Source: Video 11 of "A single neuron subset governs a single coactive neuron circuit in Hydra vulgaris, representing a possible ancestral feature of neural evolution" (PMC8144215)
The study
The authors made transgenic Hydra expressing the calcium sensor GCaMP6s in neurons defined by the neuropeptide gene Hym-176A or one of its paralogs, and filmed neuronal activity together with body movement to ask what these neuron subsets do.

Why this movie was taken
It views two subsets in one animal, an operative chimera made by grafting the upper half of a Hym-176B::GCaMP polyp onto the lower half of a Hym-176A::GCaMP polyp. Hym-176B::GCaMP reports neurons of the body column; Hym-176A::GCaMP reports neurons of the peduncle (foot). No procaine (a sodium channel blocker used in other movies). Single greyscale panel; brighter means higher calcium, and both subsets appear in the same channel. The animal is held between two glass slides with a 0.1 mm spacer under a fluorescence dissection microscope. Recorded at 30 ms per frame and shown at real-time speed; many frames in the file are duplicates. No clock or scale bar is printed.

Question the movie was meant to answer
When are the neurons of the body and of the foot active relative to each other, and how do the lengths of the two regions change over the same period?

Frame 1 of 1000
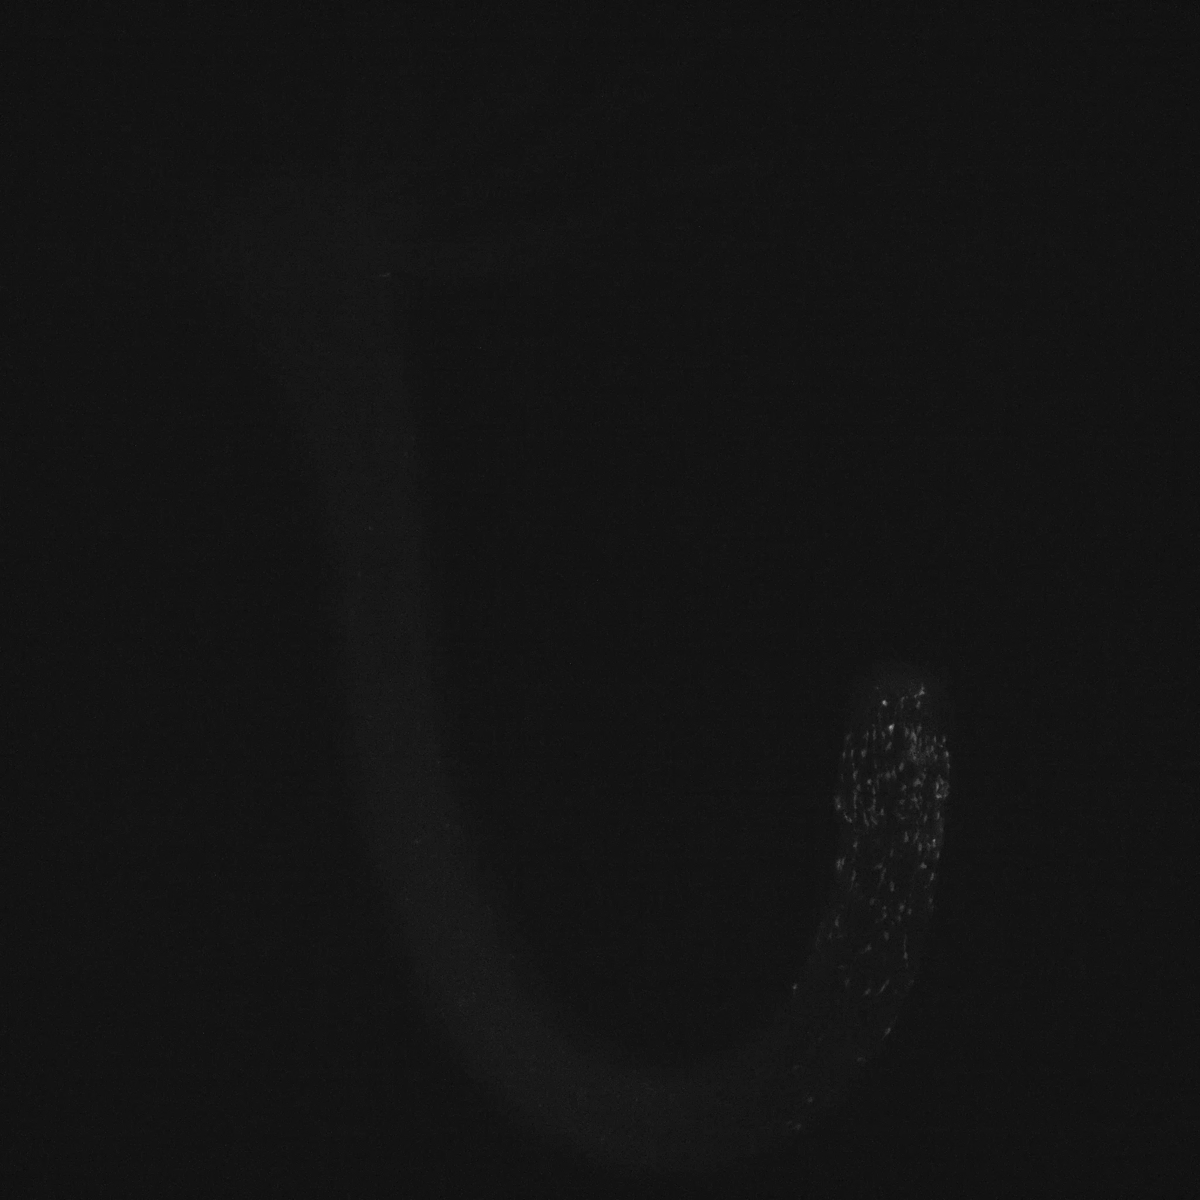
This polyp is a two-layered tube of epitheliomuscular cells around a gut cavity, controlled by a diffuse nerve net with no brain. In Hydra generally, longitudinal fibres of ectodermal cells shorten the column, while circular endodermal fibres oppose them and help it lengthen. From other work, the neuropeptide Hym-176 makes the peduncle ectoderm contract, so the neurons that make it are candidates for driving local muscle. The graft puts GCaMP6s in body-column neurons (Hym-176B) above and peduncle neurons (Hym-176A) below, so the movie can test whether the two subsets fire together or in sequence, and whether each region shortens when its own neurons fire.

At this moment the column is long, slender and bent into a J, with a faintly visible head and tentacles at one end, so the body muscle appears relaxed. Only the peduncle neurons stand out: many separate cell bodies, densest just above the basal disc and thinning toward the body. The body neurons are almost invisible, consistent with low calcium and no ongoing burst, although weak reporter expression would look similar. One frame cannot tell whether the peduncle cells are firing, decaying from an earlier event or simply showing a brighter resting signal; later changes in brightness will decide.

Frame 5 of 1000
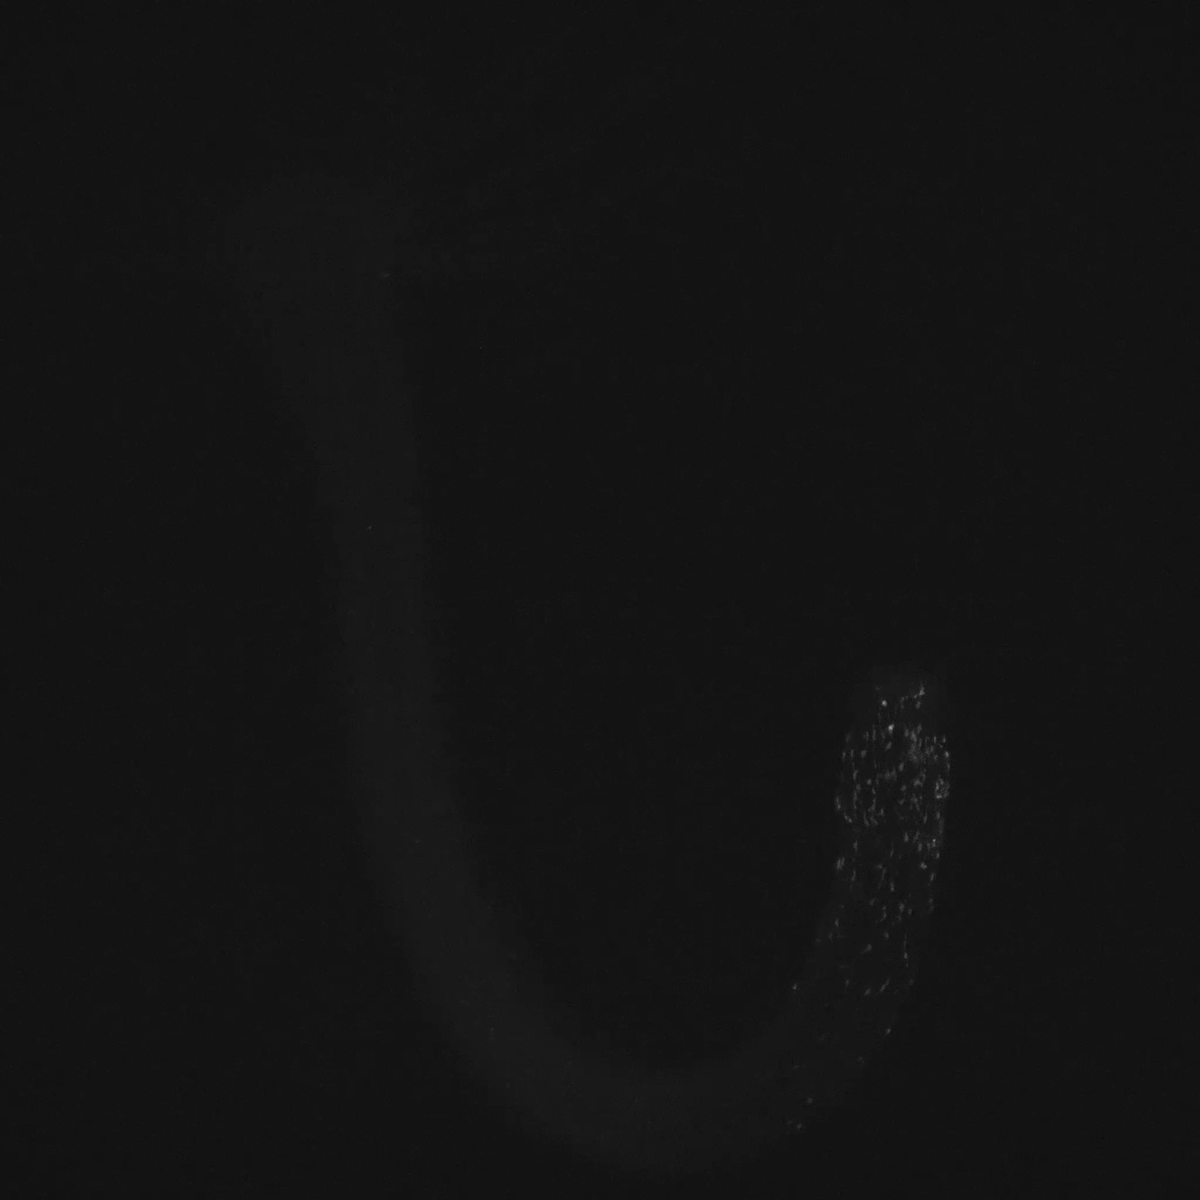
Neither neuron subset visibly changed its activity, and neither region changed length, over these roughly 120 ms. The same peduncle cell bodies stay bright in the same places with no new cells joining them, and the body column carries only a few faint, steady points, so no burst began in either half of the chimera. The muscle is equally quiet: the column keeps its long, slender bend and the peduncle its length.

This steadiness argues against a fast calcium rise in the peduncle neurons right now, but does not show that they are silent. GCaMP6s typically takes many hundreds of milliseconds or more to fade after firing, so a slow decay from an earlier event could look flat over so short a window, as would a high resting signal. The slight loss of faint detail comes from video compression and is not a fall in calcium.

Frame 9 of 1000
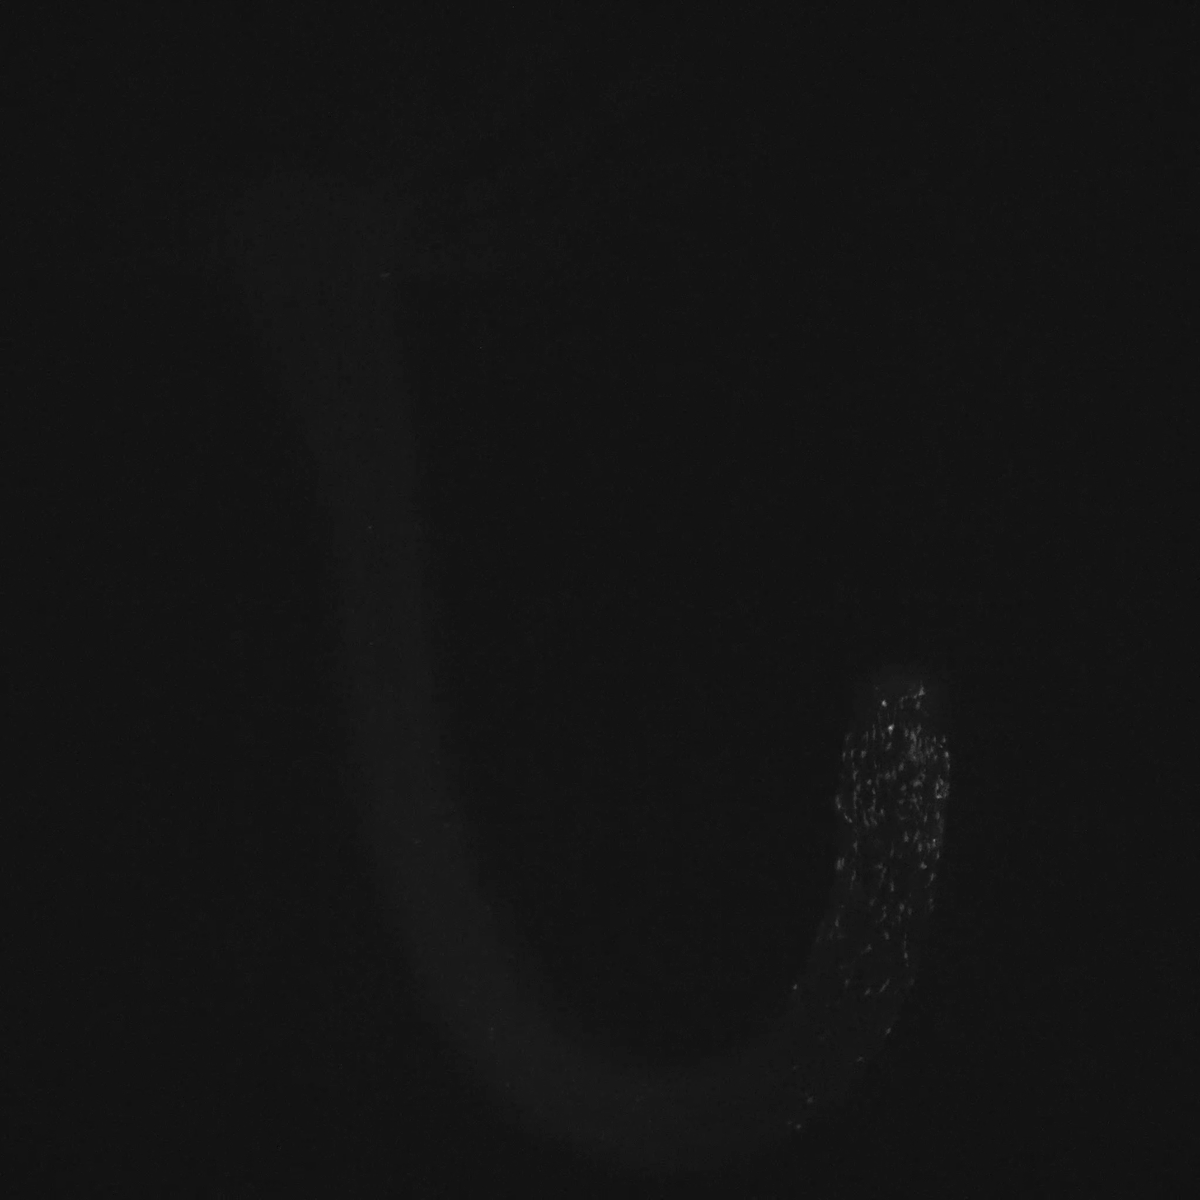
Both neuron subsets and the muscle stayed in the same state for another 120 ms or so. The same peduncle neurons remain bright, with the same cells brighter or dimmer than their neighbours. The edge of the bright population has not moved toward the body, so no wave of calcium is spreading out of the foot. In the body column, the few faint points show no rise shared across the subset, as a synchronous burst would produce.

The column and peduncle also keep their length and bend, so no contraction has started. With about a quarter of a second now covered, the fixed cell-to-cell pattern probably reflects a high resting GCaMP6s signal that differs between peduncle neurons, although a slow decay from earlier firing is still possible. This stretch can serve as a provisional baseline for judging the first clear rise in either subset.

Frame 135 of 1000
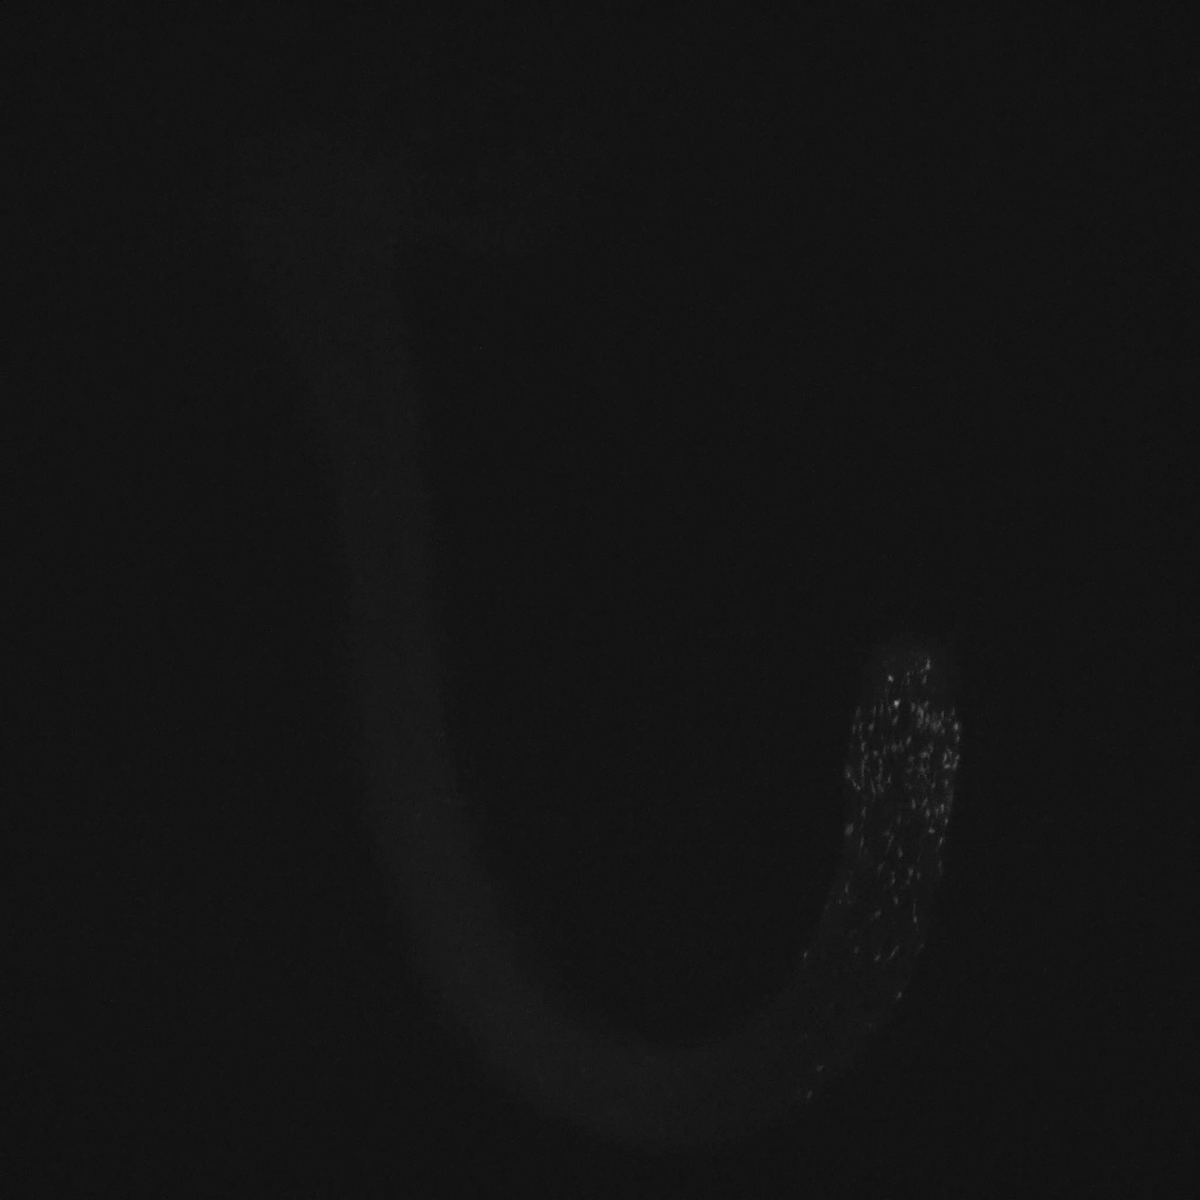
Neither neuron subset fired detectably over this interval, which lasts up to about 3.8 s (less if the duplicated frames stretch the count). The same peduncle neurons stay bright, with the same differences between cells, and the body neurons show no shared rise. GCaMP6s fading from one earlier event should have dimmed noticeably by now. The steadiness therefore favours a high resting signal in the Hym-176A cells, from strong reporter expression or raised baseline calcium, although steady low-rate firing could look alike.

Late in the interval the polyp shifts headward and slightly sideways after a long still stretch, but this is not a contraction. Peduncle neurons near the basal disc and those near the body move by nearly the same amount, so the spacing between them is kept and the peduncle has not shortened. The body column also keeps its length and bend. With no calcium rise alongside it, the shift is probably passive sliding or movement of the mount rather than muscle driven by either subset.

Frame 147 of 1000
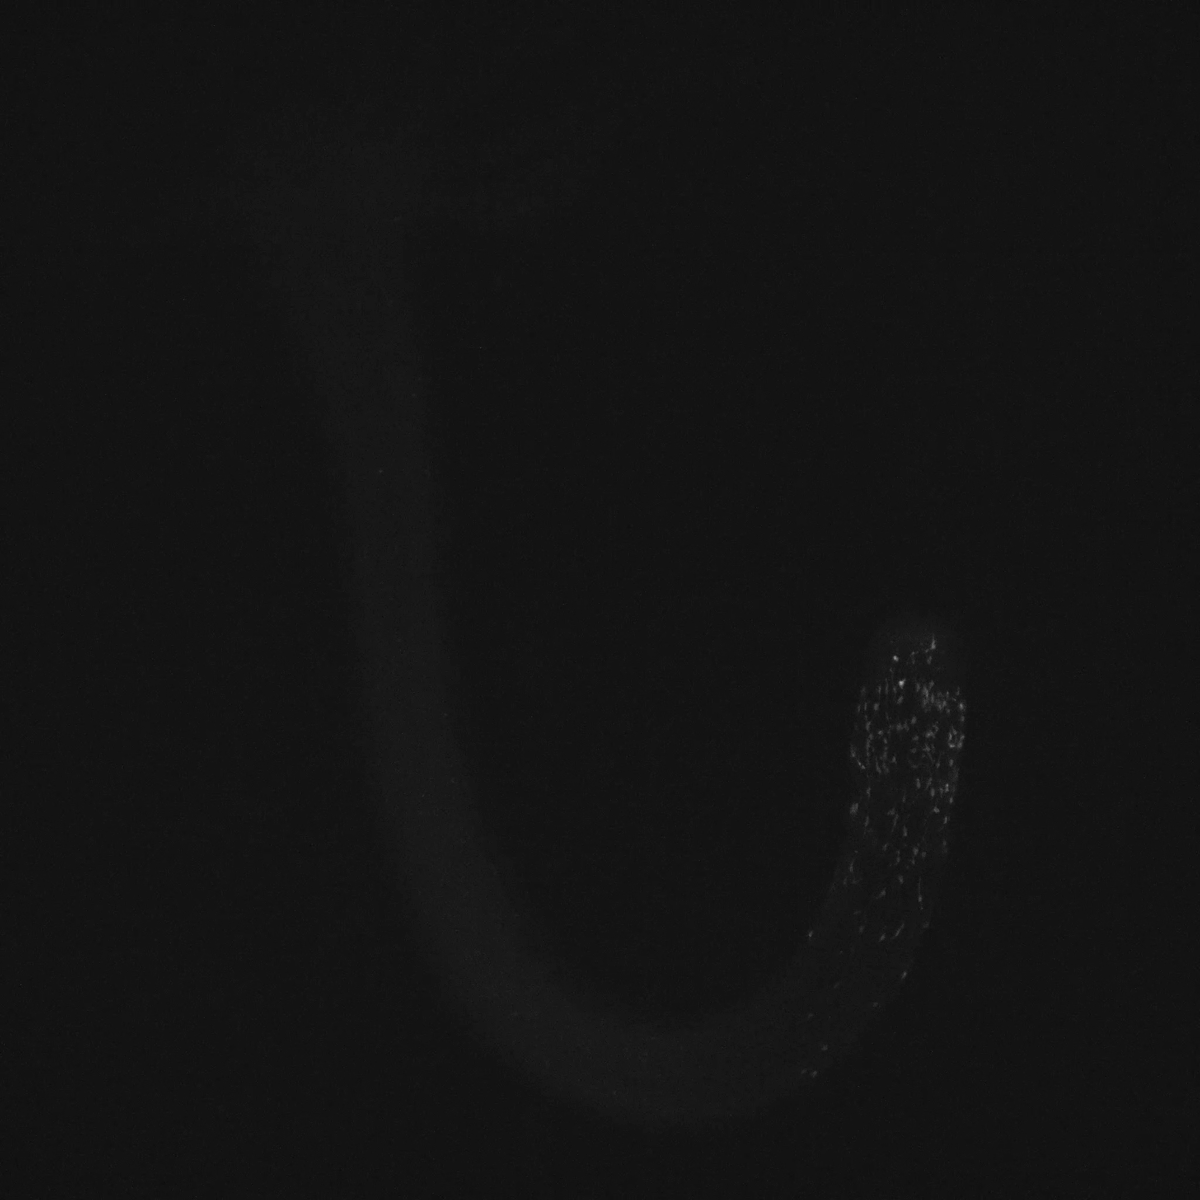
Neither neuron subset began a burst. Over these 0.36 s or so the polyp finished the shift noted before, moving most in the first half and nearly settling by the end. The head, the bend of the column and the basal disc all travel the same way by about the same amount, and the peduncle neurons keep their spacing. This strengthens the reading of passive sliding: a longitudinal contraction would bring the head and foot closer along the column, and a peduncle contraction would crowd the Hym-176A cells together.

A few faint points become clearer in the body column and near the body–peduncle boundary as the movement slows. They are probably weakly labelled neurons regaining detail lost to motion and compression, since they appear as isolated dots with no rise shared across the body subset. The peduncle cells keep their relative brightness, so moving the animal apparently did not trigger a detectable mechanosensory response in either subset.

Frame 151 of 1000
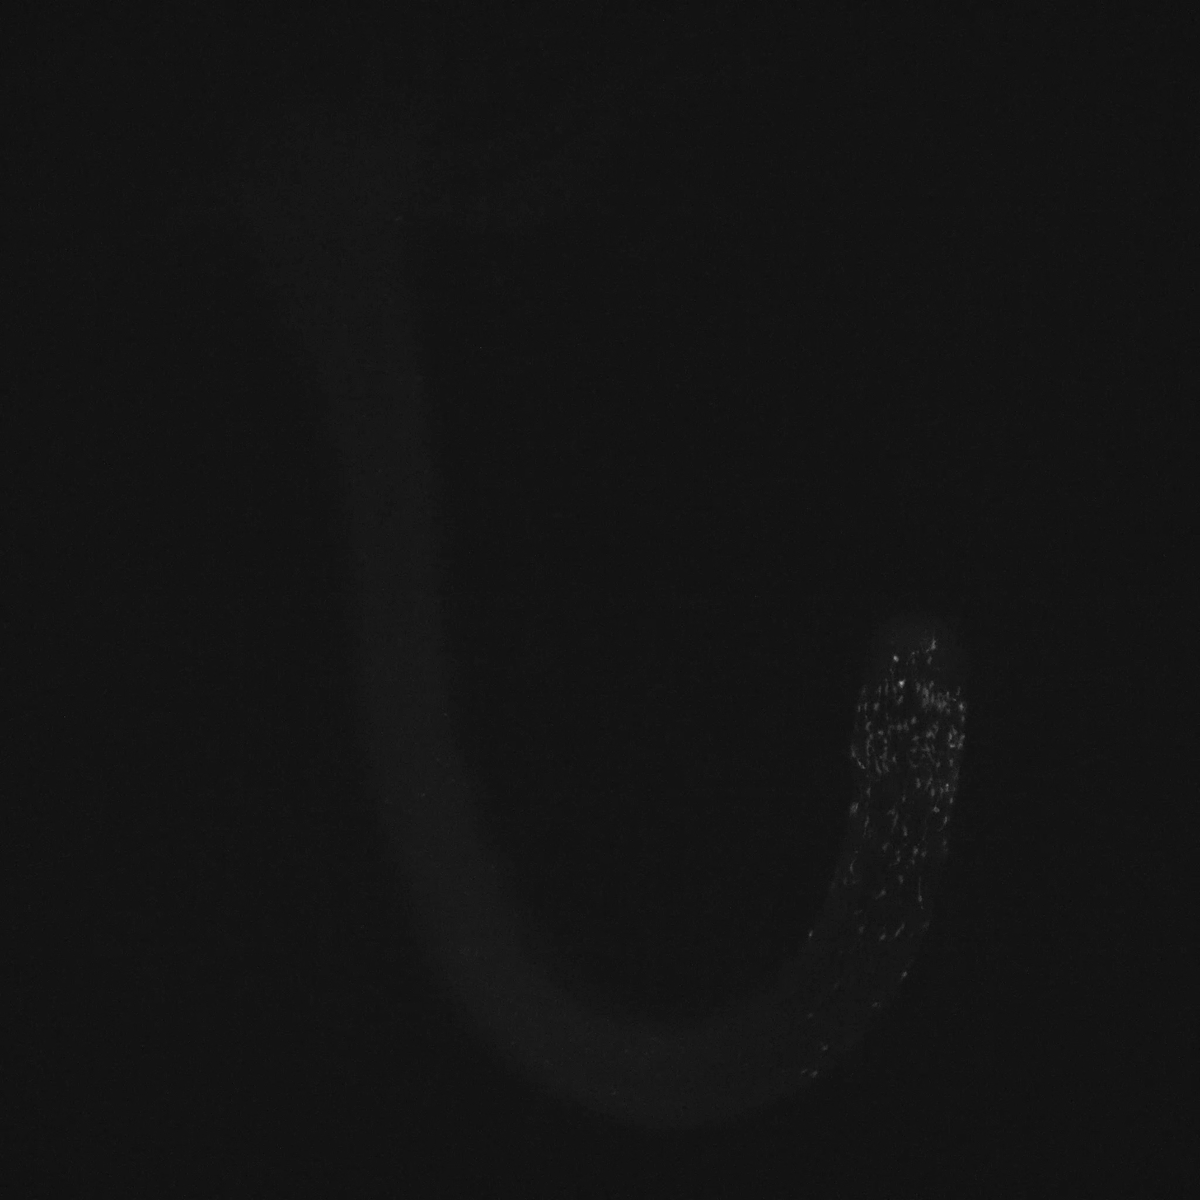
Neither neuron subset fired detectably over these 120 ms or so, and neither region changed length. The same peduncle neurons stay bright with the same spacing and relative brightness, and the body neurons show no shared rise. A few faint body points lose clarity while others stay put, which is more likely video compression than individual cells turning off, since GCaMP6s would rarely fade that fast.

The polyp has now come to rest: the bend of the column, the head and the basal disc all hold their positions. It settles at the length it had before the shift, with no sign of shortening or recoil, so the muscle layers were probably not driving that movement. Both halves of the chimera therefore remain at the quiet baseline, still without evidence on which subset fires first.

